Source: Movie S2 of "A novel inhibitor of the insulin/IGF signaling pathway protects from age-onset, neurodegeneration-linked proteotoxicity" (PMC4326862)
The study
The authors test NT219, a small-molecule inhibitor of insulin/IGF signalling, in human cells and in C. elegans, including worms that express aggregation-prone proteins linked to neurodegenerative disease.

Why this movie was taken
It belongs to a motility assay comparing crawling of young (day 1) and old (day 11 of adulthood) worms. These are day 11 worms expressing 35 glutamine repeats fused to yellow fluorescent protein (polyQ35-YFP) in body wall muscle, grown on bacteria with the empty RNAi vector and given only the drug vehicle (cyclodextrin solution) from day 1 of adulthood. Companion movies show untreated polyQ0-YFP worms, and NT219-treated and daf-2 RNAi-treated polyQ35-YFP worms. Single panel; dark shapes on a white background, with no visible fluorescence colour. The large black block at the right edge is not explained. 60 frames, 640 by 480 pixels; frame interval and scale not given.

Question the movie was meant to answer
How do vehicle-treated polyQ35-YFP worms move at day 11 of adulthood, and how much does each worm change position?

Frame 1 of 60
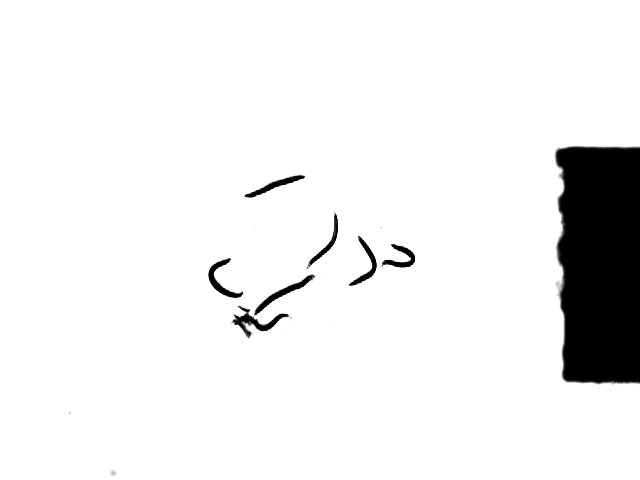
Seven adult *C. elegans* lie near one another, and their motor system is about to be tested by how far each one crawls. A worm crawls by alternately contracting the dorsal and ventral body wall muscles, which pull against the cuticle and pressurised body. Motor neurons excite one side while inhibiting the other, so bends travel along the body and push it across the surface.

These muscle cells carry polyQ35-YFP. Other work shows that this repeat length is near the aggregation threshold: the protein starts out soluble and collects into foci that are clear by about day 4 of adulthood (PMC8315803), and motility falls with age. Lowering insulin/IGF signalling through DAF-2 delays this, largely via DAF-16 and HSF-1. These worms received only vehicle and empty vector, so that pathway should still be active and they serve as the unprotected reference. The silhouettes show posture only, not aggregates or signalling.

Few worms hold the full S-wave of a crawling animal. Two are nearly straight, and four form a single arc or hook; only the one beside the ragged dark patch, whose nature is unclear, shows successive opposite bends. This fits weak wave generation, but turning or resting worms can look the same, so only displacement will tell.

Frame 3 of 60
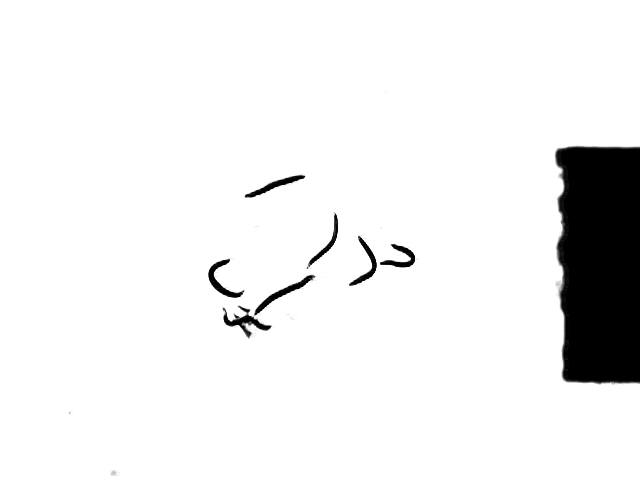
One worm is crawling while the other six stay put, so its motor circuit and muscle still produce a working wave at day 11. The animal at the ragged patch slides through it, withdrawing its trailing end and emerging on the far side, a shift of about a third of a body length. Its trough beside the patch stays almost fixed on the surface as the body passes along it. The bend is therefore travelling backward along the body about as fast as the worm advances, with little slip. Head and tail cannot be told apart, so this could be forward crawling or a reversal.

The other six keep their positions, and only the two strongly curved worms shift slightly, each at one end. Muscle weakened by polyQ35 aggregation could explain the lack of travel, but so could ageing neurons, quiescence or death. The contrast suggests that decline is uneven between individuals, though this interval is short.

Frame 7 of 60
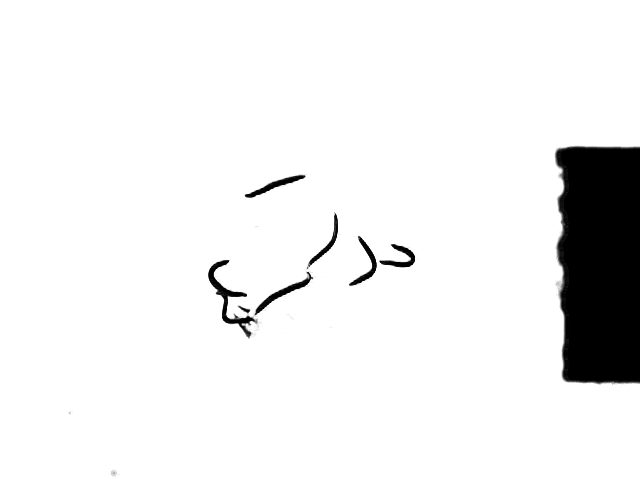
The crawling worm keeps making fresh bends at its leading end and passing them back. That end swings to one side, then the other, then back again while the body follows out of the patch, until it meets the curved neighbour. New bends starting at the advancing tip suggest a head leading forward crawling, though anatomy cannot confirm it.

Three worms that stay in place now show local movement. The curved neighbour uncurls and extends its nearer end around the time of contact, so touch may have triggered it, but spontaneous movement is possible. The long worm beside the patch flexes its far tip into a small hook. More subtly, the hooked worm farthest from the patch straightens the bent end nearest its neighbour. All three are therefore probably alive, yet none of these bends spreads along the body. In ageing *C. elegans*, head or tail movement can outlast whole-body crawling; polyQ35-damaged body wall muscle may add to that here, but failing motor neurons or low drive would look alike. The other three remain still.

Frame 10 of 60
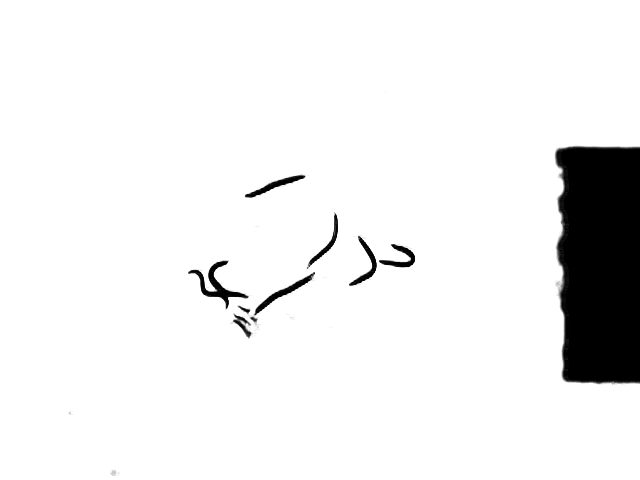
The crawling worm propels itself across its curved neighbour with a wave that remains coordinated from end to end. Its leading end turns along the neighbour, then to one side and back the other way, while the body follows the same track and the trailing end leaves the patch, an advance of a little over half a body length. Its dorsal and ventral muscles are therefore still alternating with enough force to travel, whatever polyQ35 aggregates they may contain.

The crossed neighbour does not crawl away; only its nearer tip dips briefly. Healthy *C. elegans* often respond to body touch by moving off, so it may have weak touch sensing, low drive or failing muscle. The long worm straightens its hooked far tip, showing that the muscles there can bend and release, but the movement again stays local. The other four remain still, so displacement is still confined to one of seven animals.

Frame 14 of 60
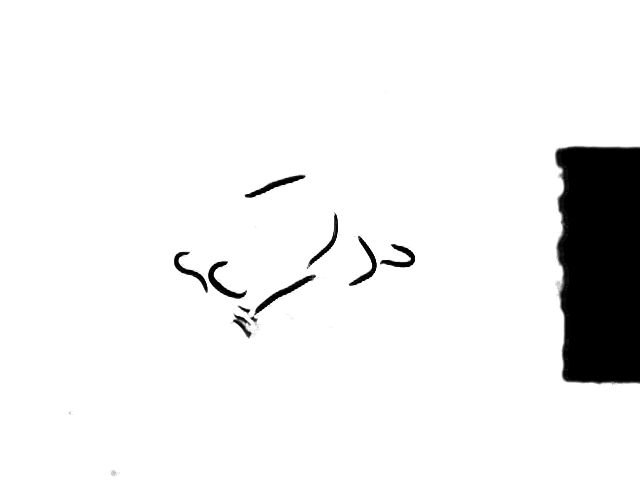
The crawling worm finishes crossing its neighbour and leaves it behind, so its wave still pulls the whole body along, by about half a body length. Its leading end first extends outward while the trailing end slides along the neighbour and comes free. The leading tip then curls tightly back over one side, replacing the shallower curve it held while advancing. In *C. elegans*, the head muscles steer and a deep bend there often starts a turn, so this is probably a change of heading. A single posture cannot separate that from an exaggerated swing.

The neighbour keeps its C shape and its place after prolonged contact, and only the tip that was beneath or beside the crawler flicks up slightly. That strengthens the case that it can contract locally but does not turn this into travel; weak touch response, low drive or polyQ35-damaged muscle remain possible. The hooked worm bends its straightened end over again slightly, and the other four show no clear movement.

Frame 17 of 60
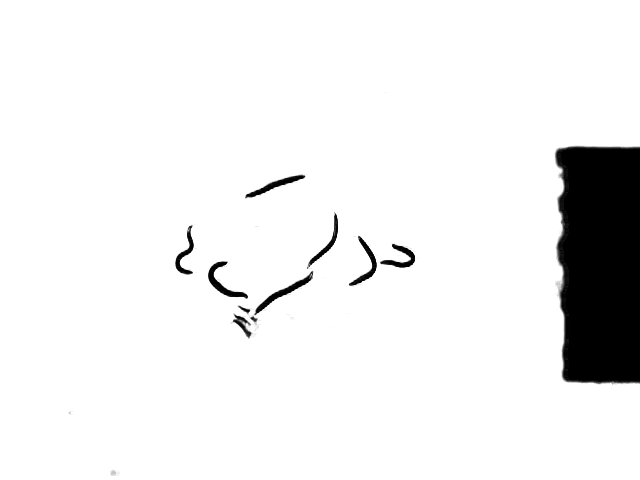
The crawling worm turns its tight curl into a new heading, which supports reading it as a steering bend. Its leading end extends out of the hook, away from the neighbours, then bends to the opposite side, while its trailing end is drawn in by a little under half a body length. The deep bend stays almost fixed on the surface as the body feeds through it. The bend is thus handed from segment to segment toward the rear, in *C. elegans* probably by motor neuron coupling and stretch feedback, so curvature set by the leading muscles steers the whole animal.

The curved neighbour flips its near tip from one side to the other, showing that opposing muscles there can still alternate. The long worm hooks its far tip again. The hooked worm also bends the limb behind its mobile end a little more, without moving off. None of these bends becomes a travelling wave, so local contraction persists without travel; polyQ35-weakened body muscle or poor neural drive could explain this. The other three show no clear movement.

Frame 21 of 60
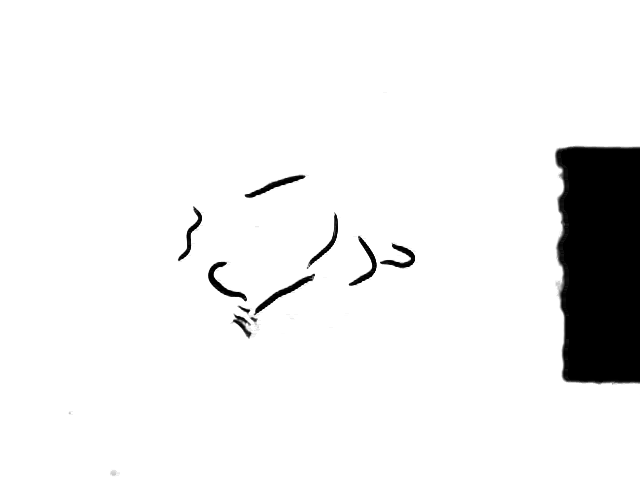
The crawling worm completes its turn and returns to regular forward undulation. Its rear slides around the deep steering bend and leaves it behind, so that bend has now travelled the full length of the body and run off the trailing end. Meanwhile the leading end swings to one side, then curls back to the other, replacing the lost curvature with a shallower bend. The whole animal advances about a third of a body length along its new heading. Tight turns and ordinary crawling probably share this machinery: leading muscles set the curvature, and the body motor circuit relays it rearward.

The long worm straightens its far tip again, and the curved neighbour bends its near tip slightly further over. These repeated tip movements show muscle that can still contract and relax, but no wave enters the body. The hooked worm dips its mobile end briefly. The nearly straight worm's end may flex, too slightly to be sure. The other two stay still, so travel remains limited to one animal.

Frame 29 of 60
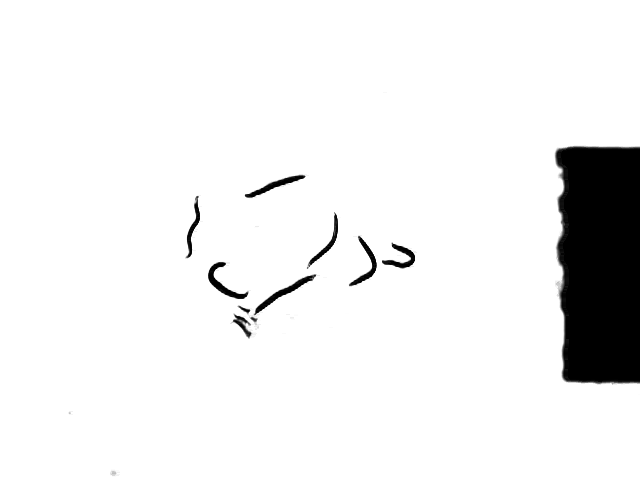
The crawling worm loses its forward drive and then slips slightly backward, so even the one mobile animal now makes little progress. At first both ends advance by about a fifth of a body length. The trailing end then stops, while the leading tip keeps swinging from one side to the other, and the body straightens as its bends become shallower. Head-steering activity therefore seems to continue without a strong body wave. Finally both ends shift back by about a seventh of a body length and the trailing end forms a new small hook, which suggests the start of a reversal. In *C. elegans*, reversals use different command interneurons and motor neurons from forward crawling. A normal change of state is thus as plausible as muscle fatigue or polyQ35 damage, and the backward shift is still small.

The curved neighbour straightens its near tip and flips it to the opposite side, again without recruiting the rest of its body. The long worm's far tip may flex slightly, and the hooked worm makes small flexes of its mobile end; the other three stay still.

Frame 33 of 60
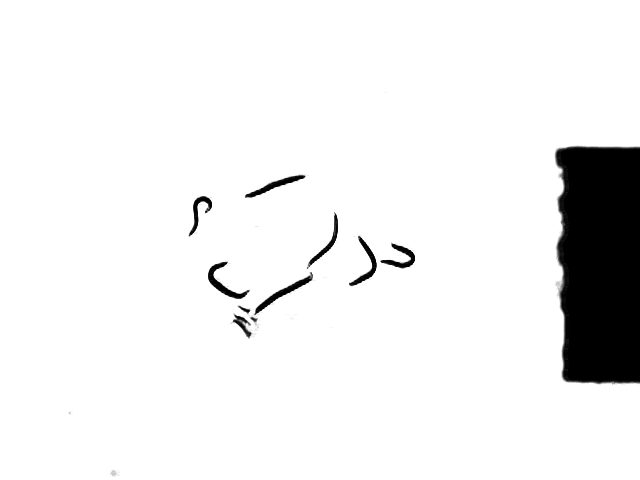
The crawling worm resumes forward travel and steers into another deep turn, so the suspected reversal was at most a brief backward slip. The body wall muscle can therefore still power a strong bend; the earlier loss of drive was more likely a passing change of motor state than lasting failure. Its leading end swings over toward the nearly straight worm, and the body feeds into the bend while the trailing end is drawn up by a little over a third of a body length. Progress stalls briefly midway, then resumes as the leading end tightens into an almost closed curl. The crown of the bend hardly moves on the surface, again indicating little slip. This curl probably starts a new heading, with curvature set at the head and relayed rearward.

The long worm hooks its far tip once more, and the curved neighbour opens its end farther from the patch slightly. The hooked worm's mobile end flexes a little. None of them turns this into travel, and the other three stay still.

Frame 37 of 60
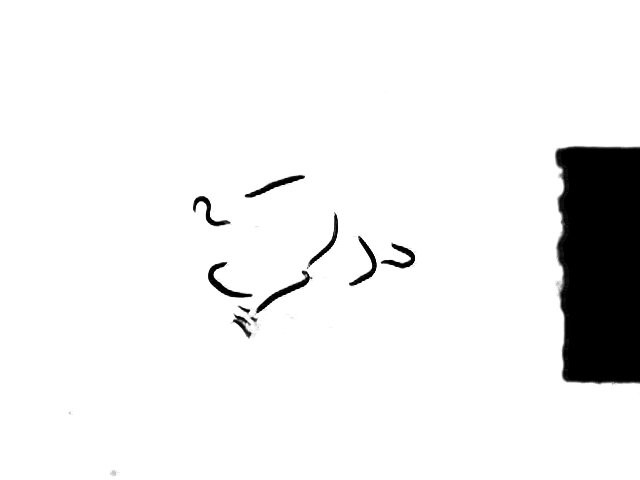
The crawling worm carries its deep turn through, confirming that the curl was the start of a new heading. Its leading end extends out of the curl, back alongside its own body, then bends to the opposite side and runs out past the end of the nearly straight worm. The trailing end is drawn up steadily by a little over a third of a body length, while the crown of the turn stays almost fixed on the surface. One bend is therefore moving rearward as its opposite forms behind the leading tip, so the motor circuit is still alternating dorsal and ventral contraction in muscle that can bend sharply, even with polyQ35.

The curved neighbour straightens its near tip and holds it. The long worm's far tip stays hooked, and the body just behind it now bends slightly too. This may be contraction spreading a short way, or passive bending by the tip, but neither animal travels. The other four remain still.

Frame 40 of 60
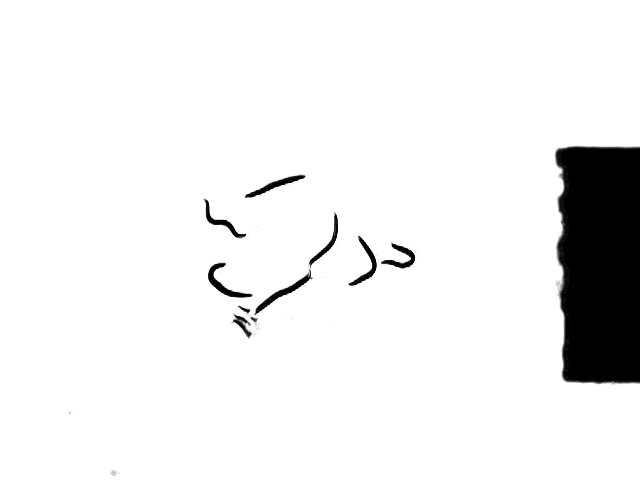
The crawling worm finishes its second turn and returns to ordinary undulation, repeating the sequence of its first. Its trailing end slides around the crown of the turn until that bend has run off the rear. Meanwhile the leading end swings to one side, then flicks back to the other, leaving a series of shallower bends along the body. It advances by about a quarter to a third of a body length, so the motor circuit can still switch between sharp steering and regular crawling, and the muscle can follow despite polyQ35.

The long worm holds its hook at first, then straightens it abruptly, and the slight bend just behind the tip relaxes too. This fits a brief local contraction or passive bending by the tip better than a wave starting along the body. Its extended tip now appears to reach the end of the next worm, which does not respond. That worm and the other four stay still, so travel remains limited to one animal.

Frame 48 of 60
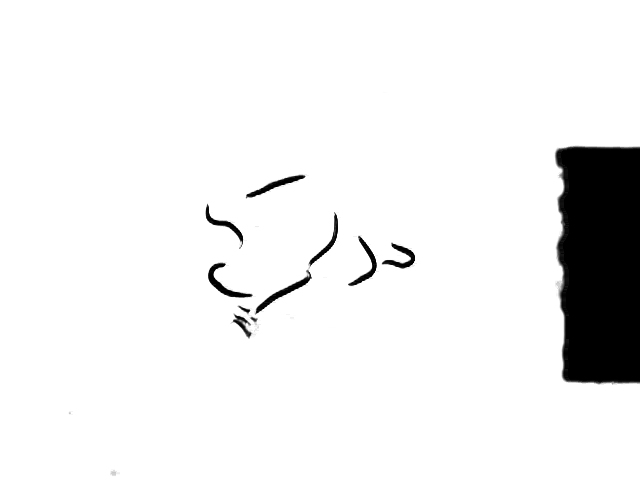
The crawling worm stalls again: its leading end keeps steering, but its body no longer turns those swings into travel. The leading tip swings toward the C-shaped neighbour, back outward, then toward it again. Meanwhile the trailing end advances and slips back twice, for a net gain of only about a tenth of a body length, and the series of bends along the body flattens into a shallower S.

The earlier stall had this same pattern, so this worm seems to alternate productive runs and turns with shuffling. Its head motor circuit probably stays active while the forward drive to the body wave weakens. Brief switches between forward and backward states would fit, but so would muscle that tires easily because of age or polyQ35. Its earlier recovery argues against a fixed loss of force.

The long worm keeps its far tip straight, then bends it again at the end. The C-shaped worm is now quiet, and the other four stay still.

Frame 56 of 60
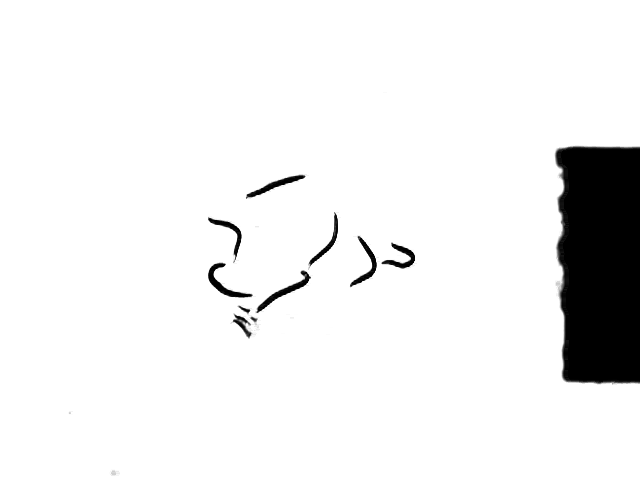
The crawling worm recovers forward travel and makes a third turn, so this stall also passes. Its leading end first curls toward the C-shaped neighbour, then extends toward that worm's near tip with a brief outward flick. The body follows by about a quarter of its length while the crown of the bend stays nearly fixed on the surface. The hook at the trailing end flattens, leaving one main bend. Most of the trailing end's advance comes early; afterwards it nearly stops while the leading tip makes small adjustments.

A second recovery weakens fixed muscle failure as the cause of the stalls. Intermittent forward drive is more likely, although fatigable muscle, from age or polyQ35, could also recover between bouts.

The long worm tightens its far tip into a hook and holds it, again without a body wave. The C-shaped worm does not respond to the approaching animal, and the others show no clear movement, so six of seven still do not travel.

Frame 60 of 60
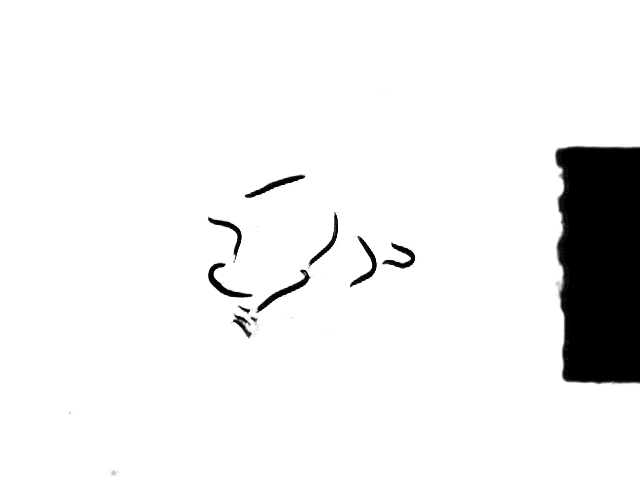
The crawling worm pauses near the tip of the C-shaped worm, with both ends and its single main bend held in place. In the earlier stalls its leading tip kept swinging; here even that steering is undetectable. This fits a brief quiescent state with lower drive to head and body alike, though fatigue is possible and the interval is too short to tell.

The long worm straightens its hooked tip and then hooks it again, so muscle there still contracts and relaxes quickly while the body behind stays out of the cycle. The nearly straight worm's end extends very slightly, tentatively adding to the earlier hint that it is alive.

Across the movie, only one of seven vehicle-treated animals travels, in bouts. Three move only locally, the C-shaped and long worms clearly and the hooked worm slightly, and the rest barely move or not at all. That fits uneven motor decline at day 11, but separating polyQ35 toxicity from ordinary ageing, and stillness from death, needs the companion movies and a touch test.

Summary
*C. elegans* crawls when motor neurons alternate dorsal and ventral body wall muscle contraction and pass bends along the body. In this movie only one of seven day 11 animals sustains that wave. It leaves the ragged patch and crosses its C-shaped neighbour (frames 1–14), turns deeply (14–21), stalls and slips back slightly (21–29), turns again and resumes undulating (29–40), stalls with two backward slips (40–48), then makes a third turn before pausing (48–60). Its bends stay nearly fixed on the surface as the body feeds through them, so muscle force becomes travel with little slip. During the two stalls the leading tip keeps swinging while the body wave weakens; in the final pause even the tip is still.

The C-shaped worm moves mainly its near tip, and the long worm repeatedly hooks and straightens its far tip through frame 60. The hooked worm slightly straightens and re-bends one end, mostly before frame 33. None of them travels. The other three barely move or do not move. Aggregation of polyQ35 in ageing muscle is known to impair motility and could contribute, but these silhouettes show neither aggregates nor neural activity. Frame interval is unknown, so no speeds follow.

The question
Vehicle-treated polyQ35-YFP worms at day 11 mostly stay in place. One of seven crawls, covering about four body lengths of path but ending only roughly one and a half body lengths from its start, because its turns bring it back toward the C-shaped worm (frames 1, 10, 29, 40 and 60). The other six shift their centres by no more than about a twentieth of a body length; three bend locally, one of them only slightly. At the end, about 80% of the area the worms first covered is still covered, against about 35% in the untreated polyQ0 movie, 34% with NT219 and 12% with daf-2 RNAi, each over 60 frames. That ordering fits less movement in this group, but it rests on one movie per group and assumes equal frame intervals. The movie answers the question clearly for relative displacement, but only partly overall: there is no scale or frame interval, and seven animals are few. It cannot by itself show that polyQ35 caused the immobility, nor any treatment benefit.

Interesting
1. The long worm's far tip bends repeatedly (frames 7, 17, 33–40, 48–60) without a body wave. Tip muscle and its motor control may outlast those of the midbody. The dissociation is clear; its cause is uncertain. In ageing *C. elegans*, transmitter release from motor neurons declines from about day 7, before muscle deficits appear between days 11 and 15 (PMC3895751), so weak neural drive is a serious alternative to polyQ35 muscle damage. Compare calcium signals in motor neurons and muscle with YFP foci along the same body, or excite body muscle optogenetically.

2. The crawler stalls while its tip still steers (frames 21–29, 40–48), then recovers. Forward drive may be intermittent, rather than muscle permanently failing; I am moderately confident. Longer timed recordings with calcium imaging of forward command neurons and muscle could separate switching from fatigue.

3. The C-shaped worm is crossed (frames 7–14) yet does not crawl away. Touch sensing, motivation or motor output may be weakened; confidence is low, with one encounter. Calibrated touch, touch-neuron imaging and age-matched polyQ0 controls would help identify the failing step.

